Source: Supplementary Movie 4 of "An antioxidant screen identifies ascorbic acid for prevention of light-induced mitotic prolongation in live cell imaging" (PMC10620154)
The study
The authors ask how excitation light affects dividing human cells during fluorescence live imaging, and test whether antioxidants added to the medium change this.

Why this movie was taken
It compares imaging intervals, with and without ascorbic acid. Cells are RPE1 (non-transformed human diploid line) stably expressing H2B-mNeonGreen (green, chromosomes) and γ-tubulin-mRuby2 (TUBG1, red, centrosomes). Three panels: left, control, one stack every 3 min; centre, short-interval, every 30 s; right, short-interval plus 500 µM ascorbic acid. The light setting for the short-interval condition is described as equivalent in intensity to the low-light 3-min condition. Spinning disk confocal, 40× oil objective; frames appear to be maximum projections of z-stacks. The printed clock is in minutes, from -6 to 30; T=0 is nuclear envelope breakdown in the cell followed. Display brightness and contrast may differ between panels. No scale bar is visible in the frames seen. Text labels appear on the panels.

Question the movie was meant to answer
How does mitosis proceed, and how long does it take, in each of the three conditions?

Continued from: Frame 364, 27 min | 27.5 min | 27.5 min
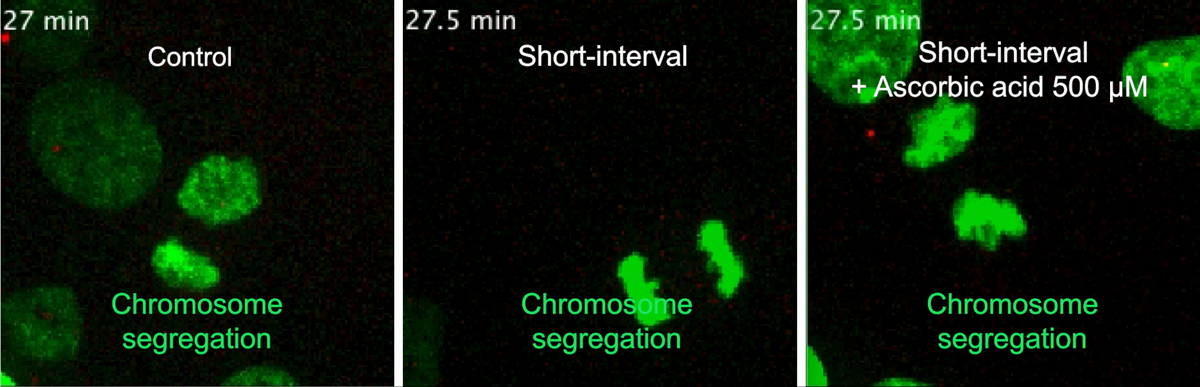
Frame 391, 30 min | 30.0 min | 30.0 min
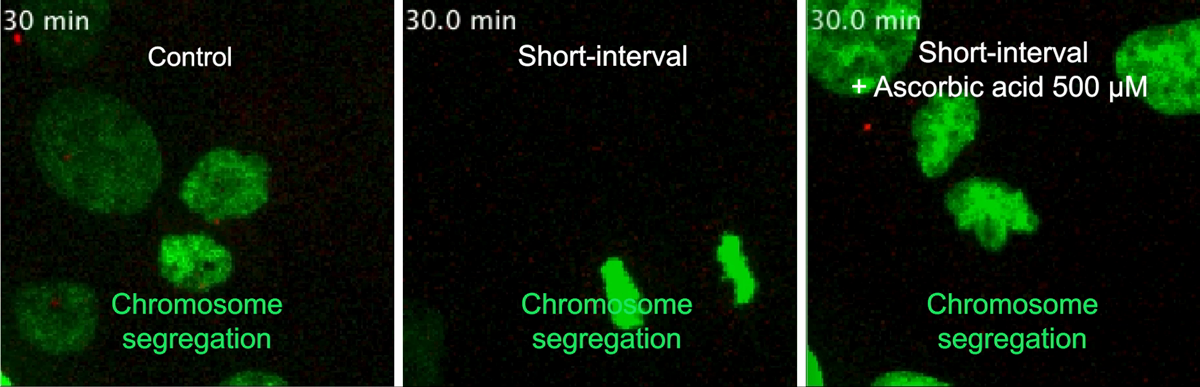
The control daughters are rebuilding interphase nuclei. The set that was still a bar at 27 min is now a rounded, grainy mass with dark gaps, like its sister. Both have therefore decondensed, with one appearing to lag, so tilt alone cannot explain their earlier difference. Falling Cdk1 activity and phosphatases probably drive this, and the gaps could be early nucleoli or simply spaces between chromosomes. A γ-tubulin spot, over the first-rounded nucleus at 27 min, now lies between the two daughters. It is probably that nucleus's centrosome, which sat on the poleward side at 21 min. Either the centrosome has moved round the new nucleus or the daughter has turned. In other human cells, centrioles leave the pole during cytokinesis, often along the nuclear envelope towards the intercellular bridge (PMC2893098). In the ascorbic acid cell, both sets are also looser, one smooth and mottled, the other still lobed, consistent with early telophase.

The short-interval cell completes late anaphase. Its sets move apart about equally and widen their spacing by roughly a third, more slowly after 28.5 min, probably through spindle elongation. Trailing arms draw in, leaving compact bars with no visible bridge. About 5 min after onset, it resembles the other two cells at that stage, so its roughly 10-min delay lay before anaphase, during chromosome alignment. That pattern fits light-induced oxidative stress relieved by ascorbic acid, but single cells cannot prove it.

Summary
These RPE1 cells condense their chromosomes, break down the nuclear envelope, build a bipolar spindle and align chromosomes, and the checkpoint normally holds sister chromatids together until they attach. H2B showed condensation from -6 to 0 min, and γ-tubulin showed the poles. At breakdown, the control and ascorbic acid cells formed chromosome rings, which closed into plates between opposite poles by about 9 min. Sisters parted at about 15.5 min with ascorbic acid and between the 15 and 18 min stacks in the control. In the short-interval cell, widely separated poles came together after breakdown and moved apart again, with chromosomes in two masses beside the spindle. These narrowed by about 12 min, and projecting arms remained past 21 min. Its sisters parted at about 25–25.5 min, and by 30 min they were two compact, well-separated sets with no visible bridge. By then the control daughters had rounded, grainy nuclei, and the ascorbic acid daughters were loosening. APC/C presumably triggered each anaphase by releasing separase, but no marker reports this.

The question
The movie answers partly. Breakdown to anaphase took about 15–21 min in the control (allowing for 3-min sampling at both ends), 25–25.5 min at short intervals, and 15.5 min with ascorbic acid. The 15–16 min frames show the ascorbic acid cell starting to separate. At 21 min, the other two cells have segregated while the short-interval cell has not; its sisters part between 25 and 26 min. All three segregate without obvious errors, so short-interval imaging accompanied delay, not arrest. The low-light 3-min cells in two other movies of the study also first appear separated at 18 min, and the high-light cells without antioxidant only at about 24 and 27 min. This fits oxidative light stress relieved by ascorbic acid, but chosen single cells cannot exclude ordinary variation. Ascorbic acid at 3-min intervals in low light was not shown here.

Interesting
1. The delay lay before anaphase. Arms lingered near one pole, yet separation then looked normal. A few poorly attached chromosomes may have sustained the checkpoint. The timing is clear, the cause a guess. Mad1 or Mad2 imaging at kinetochores, and brief Mps1 inhibition, would test it.

2. The slowest cell had poles on opposite sides of its nucleus at breakdown, which then converged, while the faster two showed rings with a pole at the opening. In HeLa cells, centrosomes on one side give a ring and centrosomes on opposite sides do not (PMC5832872). Early pole geometry may therefore influence how quickly kinetochores attach, independently of light. Confidence is low, since poles were often faint and a projection hides separation in depth. Pole spacing in 3D and mitotic duration could be correlated across many cells in each condition.

3. The control's sister nuclei decondensed unevenly: one rounded by 24–27 min, the other by 30 min. Their local phosphatase activity or envelope assembly might differ. I am moderately confident in the lag, though tilt may exaggerate it: the γ-tubulin spot of the first to round passed from its poleward side to between the daughters by 30 min, so that daughter may have turned. Lamin or nuclear-import reporters with full 3D volumes, imaged gently, would test this.

